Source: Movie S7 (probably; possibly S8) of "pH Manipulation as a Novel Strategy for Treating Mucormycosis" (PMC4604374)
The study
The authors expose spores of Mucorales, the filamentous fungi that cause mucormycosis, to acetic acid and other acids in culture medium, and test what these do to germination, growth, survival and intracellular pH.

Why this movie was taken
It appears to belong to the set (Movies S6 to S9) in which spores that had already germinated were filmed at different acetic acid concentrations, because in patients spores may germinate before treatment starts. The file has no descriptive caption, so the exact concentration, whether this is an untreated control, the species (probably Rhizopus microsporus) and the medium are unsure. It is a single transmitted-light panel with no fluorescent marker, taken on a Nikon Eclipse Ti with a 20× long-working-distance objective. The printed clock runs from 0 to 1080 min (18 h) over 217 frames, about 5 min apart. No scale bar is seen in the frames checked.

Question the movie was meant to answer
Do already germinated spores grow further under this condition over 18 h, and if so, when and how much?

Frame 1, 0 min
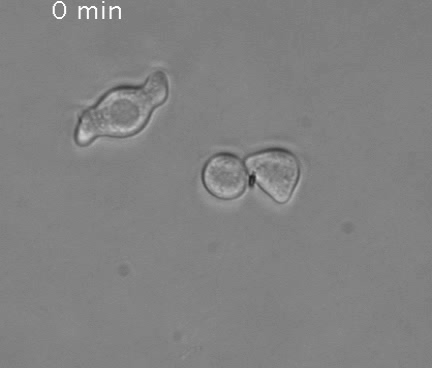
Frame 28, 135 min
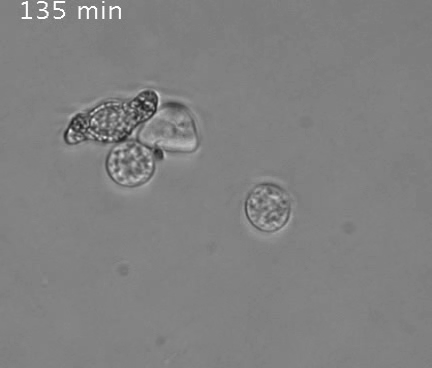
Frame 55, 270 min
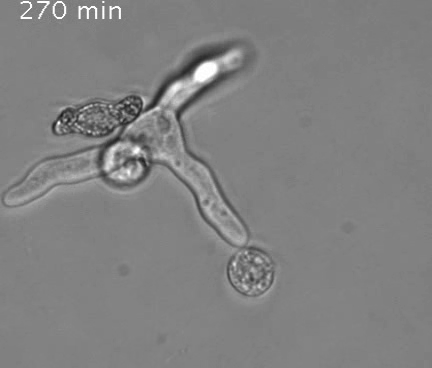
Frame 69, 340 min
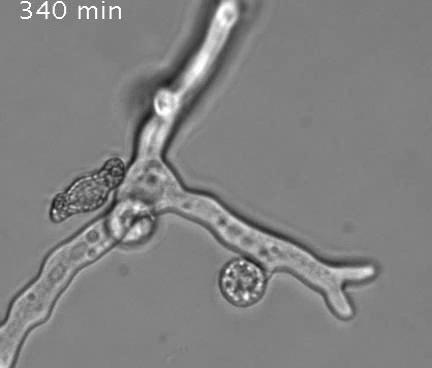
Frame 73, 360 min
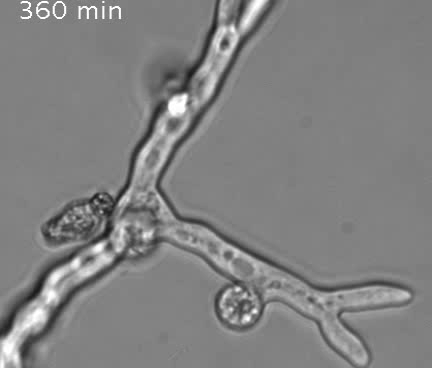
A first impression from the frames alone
A granular interior passes through a large-vacuole stage and clears just before polarised growth returns. Seen: the cell is full of granules and vacuole-like bodies to about 95 min, shows one large round body at 100-110 min and a smooth, pale interior by 120 min, and projects tips by 180 min. Its outline stays taut. The spores that remain granular never form tubes while visible. Inference: clearing may be a recovery checkpoint, with vacuole fusion restoring pH or turgor before secretion can be focused on tips. The order of events is clear; the causal link is not.

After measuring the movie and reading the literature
One acid-stressed fungal cell clears, then grows
In dilute acetic acid one of four fungal cells in view turned grainy, briefly showed a large central body, became nearly smooth by about two hours and then put out new hyphae; whether the clearing mattered for the regrowth is untested.

The tests that would settle the mechanism, a vacuole dye, a pH sensor and blocking vacuole fusion, cannot be run on this movie. What follows is one recovering cell, in one movie.

The movie appears to be the 0.16% acetic acid condition, because its cells match that row of Fig 8. At time zero the angular cell, round spore and germling are fairly smooth. Within about half an hour the angular cell and round spore fill with small round bodies. The germling stays smooth to 50 min, then turns coarsely granular by 60 min and shrinks. So granularity is acquired during filming, which the first reader did not note.

The reported order is real in 1 of 4 cells. In the angular cell, fine texture rises from about 6.5 to 11.3 at 80 min, one central body in a darker ring appears at 100-110 min, and texture falls to 6.2 at 140 min. A corner points at 150-160 min and two tips project by 175-180 min. A few dark bodies remain and texture edges up to 7.7 at 160 min, so clearing is incomplete. Simple blur is unlikely because the cell wall sharpened while the interior faded; a tilt is not excluded. The texture measure is imperfect: spot counts failed, and a healthy germling scored 10.1 in one frame.

Other movies give dose context, not a repeat (0 of 5). At 0.3%, 0 of 4 cells seen clear or grow. At 0.08% and in the movie at 0 or 0.04%, cells grow without a comparable granular phase. A germling there carries one large round body while growing, so the large-body stage may be a return toward ordinary architecture, though the bright centre seen here is different.

The likeliest reading is a reversible acid response with adaptation. Acetate drives fission of isolated yeast vacuoles and blocks their fusion, and yeast regrowth in acetic acid tracks pH recovery. That these bodies are vacuoles, and that pH recovered here, is inference.

The checkpoint claim is weak. The round spore lost about a third of its texture without an assignable tube, the initially smooth germling failed, and hyphae later fill with vacuole-like bodies and keep growing. The first reader's contrast, that spores staying granular never grow while visible, holds for 2 cells here and 4 at 0.3%, but they may simply be the more damaged cells.

The paper pictures some of these frames but does not describe the interior change. What is left as new is the timed order in a single Mucorales cell that stayed in the acid.

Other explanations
Reversible macromolecular assembly in acidified cytoplasm (about 12%): fits acidification; against, some bodies look hollow and round; no dye. Focus, tilt or rolling (about 10%): for, shading and wall contrast change from about frame 17-20 and the round spore lifts at 160-175 min; against, wall sharpness rose while texture fell and neighbouring granules stayed sharp. Lipid or storage granules consumed before growth (about 8%): against, nearly absent at time 0. Ordinary germination programme unrelated to acid (about 5%): against, cells in sm9 and sm10 grow without this sequence.

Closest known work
Nearest opened: PMC9282455 (passages read): acetate triggers fission and blocks fusion of isolated yeast vacuoles. Same: acetate and many small vacuole-like bodies. Differs: in vitro, no recovery or regrowth. PMC8472237 (passages read): yeast lag in acetic acid tracks cytosolic pH recovery and needs the V-ATPase. Differs: populations, pH rather than morphology. PMC4850707 (passages read): acidified cytoplasm assembles reversibly. Differs: energy depletion, no vacuole sequence. PMC4058750 and PMC6952191 (abstract openings only): cell-to-cell variation in weak-acid resistance. PMC4604374, source paper, opened. Left as new: only the timed order granular, central body, clear, tips in one Mucorales cell held in acid.

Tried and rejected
Coarse texture: did not show the clearing cleanly, being dominated by shading, and was misplaced at frames 3-4; replaced by a finer band. Spot counts: not discriminating. Focus loss: tested by wall sharpness, unlikely; tilt remains open. Identical consecutive frames: none among 1-79. Lower-left tube belonging to the round spore: it emerges beneath that spore at 190-195 min and looks continuous with the angular cell, not fully resolved; if it were the spore's, the spore would be a partly cleared cell that grew. Late fate of the touching spores cannot be followed after about 390 min.

